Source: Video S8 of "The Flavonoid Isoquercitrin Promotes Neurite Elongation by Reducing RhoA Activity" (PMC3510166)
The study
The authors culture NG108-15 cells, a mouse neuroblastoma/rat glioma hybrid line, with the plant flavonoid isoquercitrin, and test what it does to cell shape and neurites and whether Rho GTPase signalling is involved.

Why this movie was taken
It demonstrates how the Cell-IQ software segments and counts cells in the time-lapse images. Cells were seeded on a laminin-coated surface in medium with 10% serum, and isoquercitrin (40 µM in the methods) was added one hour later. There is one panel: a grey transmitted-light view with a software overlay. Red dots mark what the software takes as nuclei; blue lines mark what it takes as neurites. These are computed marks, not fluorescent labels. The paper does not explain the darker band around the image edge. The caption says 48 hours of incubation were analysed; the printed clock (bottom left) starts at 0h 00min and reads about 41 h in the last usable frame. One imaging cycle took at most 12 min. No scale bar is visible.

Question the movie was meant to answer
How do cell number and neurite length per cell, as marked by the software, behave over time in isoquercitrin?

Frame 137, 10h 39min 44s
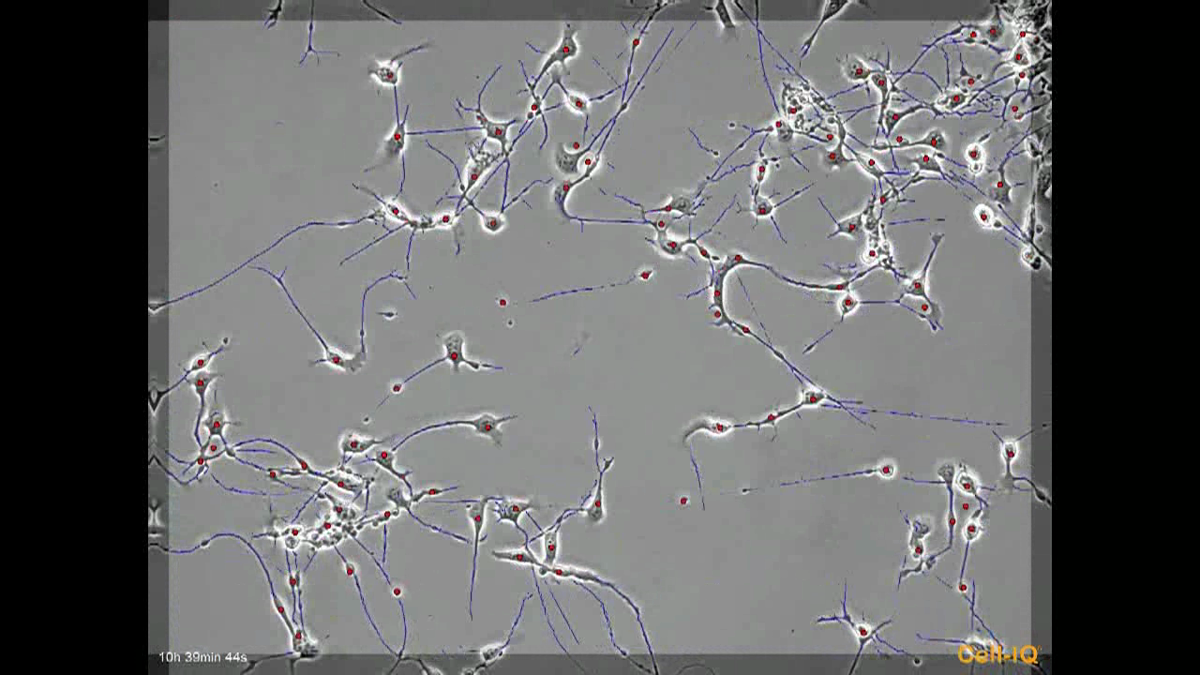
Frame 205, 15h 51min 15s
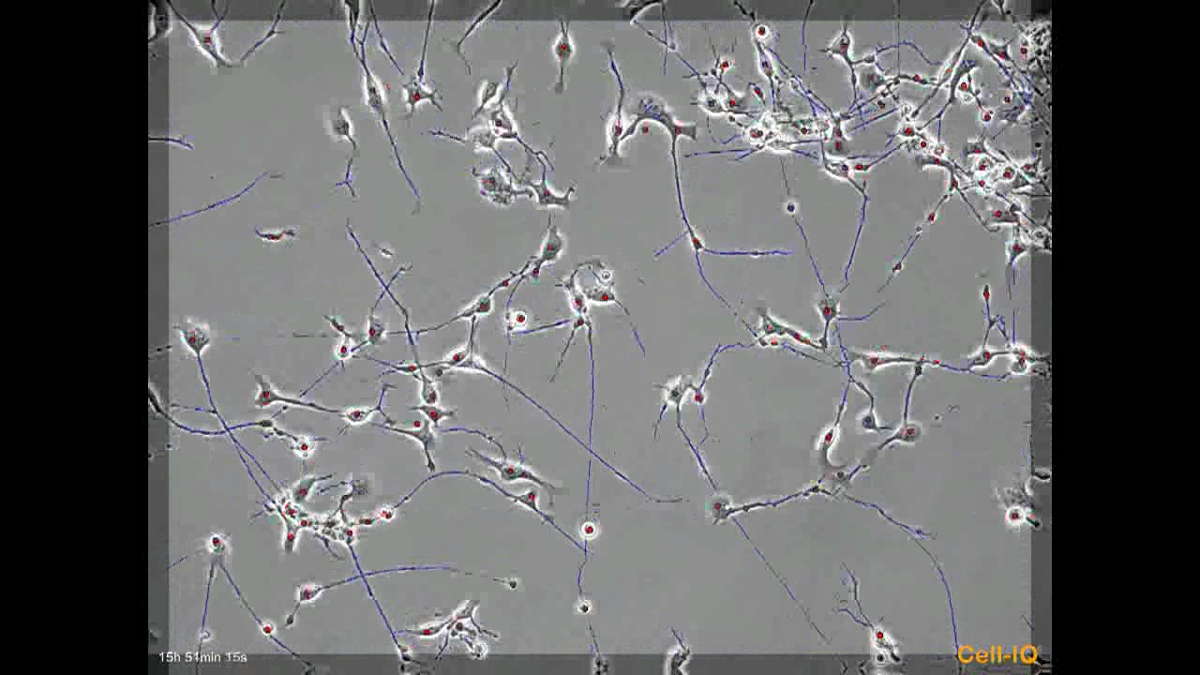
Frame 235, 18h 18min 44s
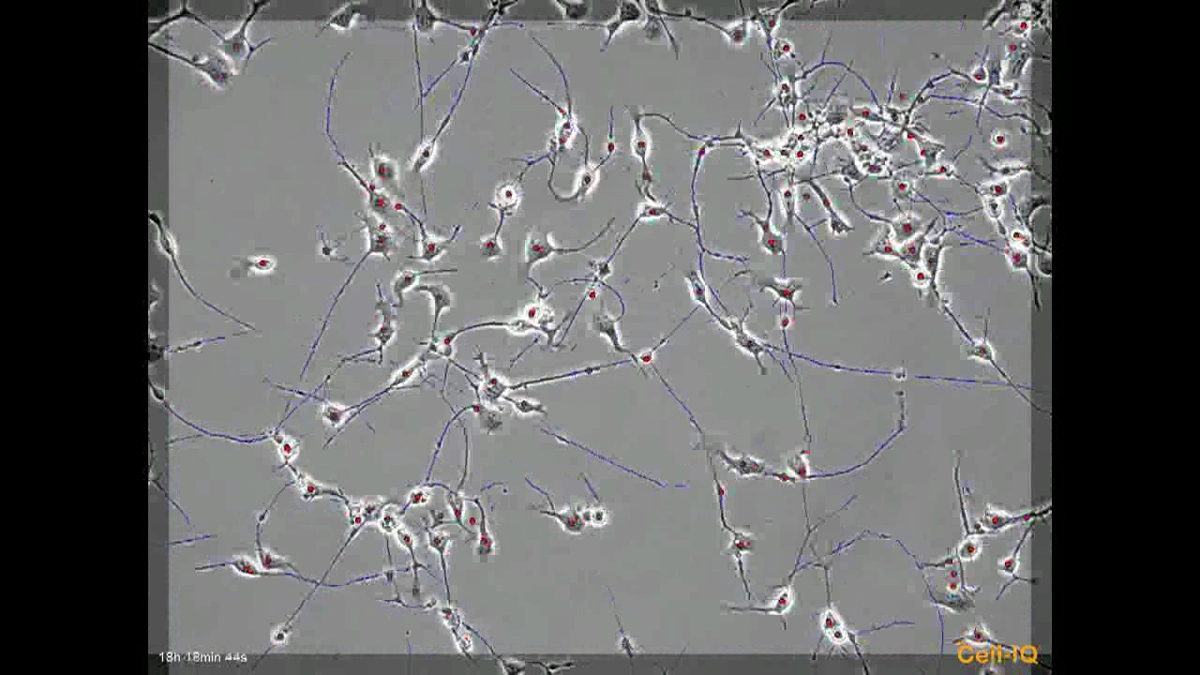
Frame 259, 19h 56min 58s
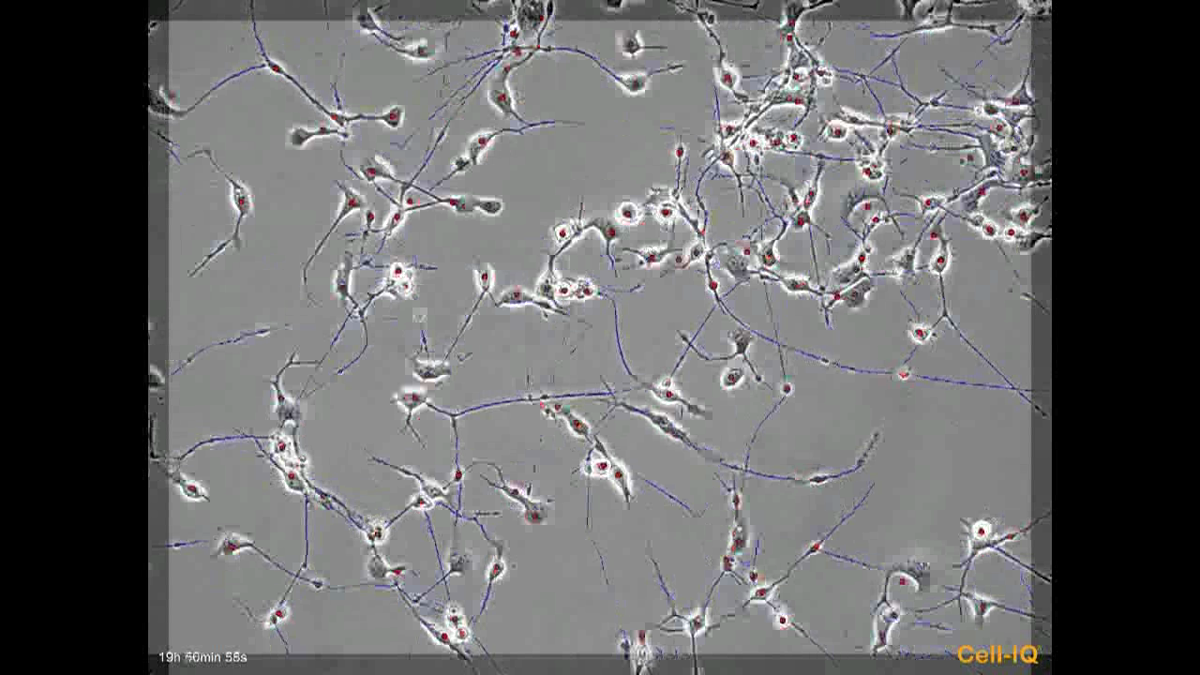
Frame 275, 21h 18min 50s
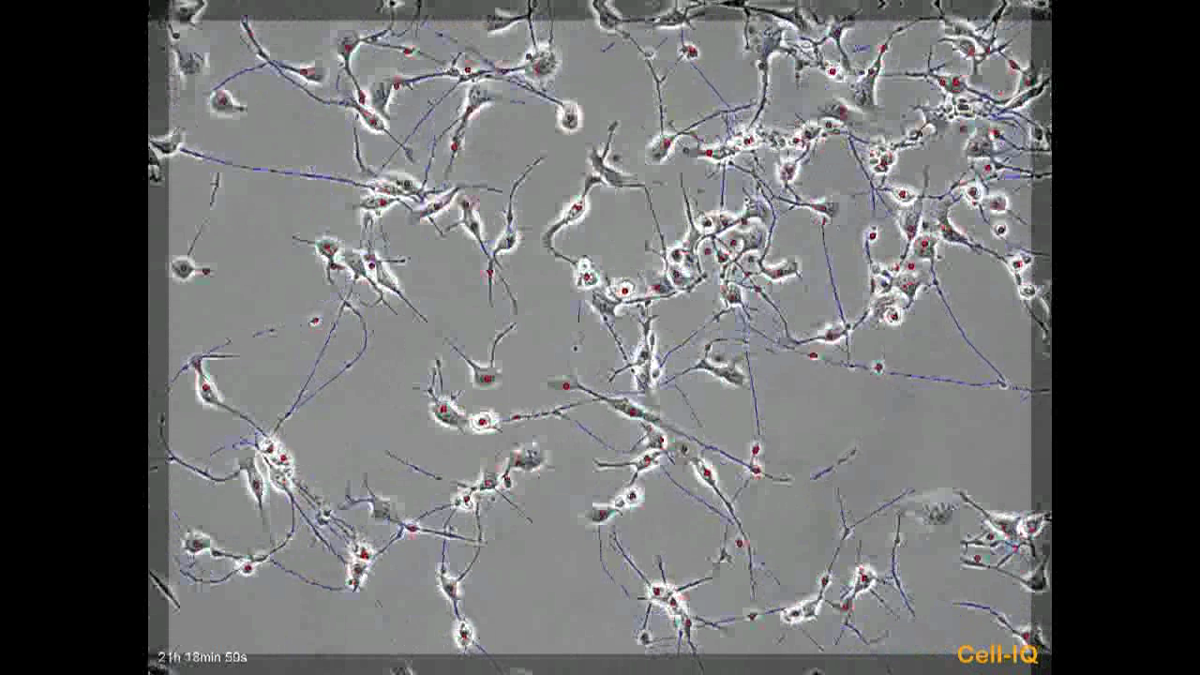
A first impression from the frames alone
The longest neurites are mostly drawn out behind migrating bodies rather than grown at advancing tips. Seen in frames: repeatedly, a far end stays nearly fixed while the cell body moves away and the process lengthens. Established knowledge: pulled axons can elongate, and RhoA-ROCK-myosin contraction usually retracts neurites. Inference: in this culture, contraction that moves bodies may increase neurite length, so a longer neurite need not report reduced RhoA activity. That bears directly on how the drug result is interpreted. Movement is well supported; the mechanism is not.

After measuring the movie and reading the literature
Some long neurites trail behind crawling cells
In these drug-treated nerve-like cells, some long processes lengthen because the cell body crawls away from a nearly fixed far end, which the source paper already reports, and one such case is also seen with the contraction pathway blocked.

The claim that the longest neurites are "mostly" drawn out behind moving bodies needs a population-wide split of length gain into body and tip parts. That test failed. An automated split of the software's traces gave about equal shares (mean tip +26.9, base +24.7 px, 174 gain events), nominally against the claim, but broken traces and a failed positive control make it uninformative. By eye, 9 of 31 rule-based picks were body-led (5 of 16 in S8, 4 of 15 in S2-S4), none clearly tip-led, and 22 were static, tangled or unscorable. One cell dragged its whole tail without gain, and one process in the Y-27632 movie may be tip-led. So body-led lengthening is real; its share is unmeasured.

The examples are clear. In S8, where stage drift is excluded, a body travels about 160 px and the process joining it to another cell nearly doubles, and two clusters separate with the process between them more than doubling. In S1, one cell, the process grows from about 164 to 318 um in 130 min while its free tip slips about 60 um toward the body and debris stays put. Lengthening of this kind also appears in S3, the control and Y-27632.

The cause is not shown by any of these movies. The reader's idea, that RhoA-ROCK-myosin contraction moves bodies and so increases length, fits poorly: with Y-27632 one followed cell crawls for about 2.5 h and its process roughly doubles, Y-27632 and C3 alone raise length per cell (Fig. S3), and the RhoA activator calpeptin shortens processes. A rear that fails to release under low RhoA/ROCK activity fits better, but adhesion was not imaged. Length remains an indirect readout that may also depend on motility.

The paper says this itself: its first Results section states that neurites were pulled out of the cell as it migrated with its tail still adhered, Fig. 1 notes slight tail translation, and the Discussion invokes delayed rear-adhesion disassembly under RhoA inhibition. Elongated tails with unchanged velocity after ROCK inhibition are known in monocytes, and towed axon growth is long established.

What is left is a modest refinement: dividing length gain into body, tip and cell-to-cell parts for each treatment, with crawling speed. The observation itself is the source paper's own.

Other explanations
1. Reader's inference: RhoA-ROCK-myosin contraction moves bodies and so lengthens processes. FOR: traction could help move bodies; towing also occurs in the control, where ROCK is not inhibited. AGAINST: with 10 uM Y-27632 one followed cell crawls from about (565,200) to (375,65) in about 2.5 h and its process goes from about 125 to 250 px, plus 2 of 5 sampled picks; Y-27632 alone and C3 raise neurite length per cell above control (Fig. S3); calpeptin shortens processes. The direct test (speed and tip/body split with ROCK or myosin II blocked, ROCK activity measured) was not run; residual ROCK or other myosin activity is not excluded. About 10%.
The reader's weaker point, that length depends on migration and is an indirect readout of RhoA, stands as reasoning but is untested.
2. Tip advance makes most of the length. FOR: automated split about equal; one possible case; 22 of 31 unscored. AGAINST: 0 of 31 clear tip-led; S1 tip moves backwards. About 20%.
3. Bridges between separating cells (including sisters) rather than tails. FOR: S8 (a) and (b), S2, S3 21 h. AGAINST: S1 has a free tip. Compatible with body-led lengthening; share unknown.
4. Drift or overlay artefact: drift excluded in S8, the S1 debris is fixed; in S3/S4 whole-image drift could not be measured. Under 3%.

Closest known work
PMC3510166 (source, opened): nearest known. Same cells, movies and towing conclusion; it explains length by failed tail release under low RhoA, opposite in sign to the reader's contraction idea. Left as new: nothing in the observation; only the unmeasured split into body, tip and bridge parts by treatment.
PMC4848558 (opened; human monocytes): Y-27632 leaves velocity unaffected but gives elongated trailing ends; C3 gives exceedingly elongated ones on 2D. Different cell type, no neurites.
PMC4532915 (opened; review): towing and tension-driven axon growth; the growth cone, experimenter or target cell does the pulling, not the neuron's own body.
PMC3335126 (not opened, opening of abstract only; PC12): migration and neurite outgrowth in regeneration.

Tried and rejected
Automated tip/base split: about equal tip and base, against "mostly" at face value; rejected because of broken traces, uncertain end assignment and a failed positive control. Stricter blue threshold: traces too broken. Rule-based sample in S2/S3/S4: ridge picker took clusters, 11 of 15 unscorable, so it cannot compare treatments. Phase correlation for drift in S3/S4: jumps of tens of px at wide time steps, unreliable. Not done: migration speed by treatment, ROCK/myosin tests.

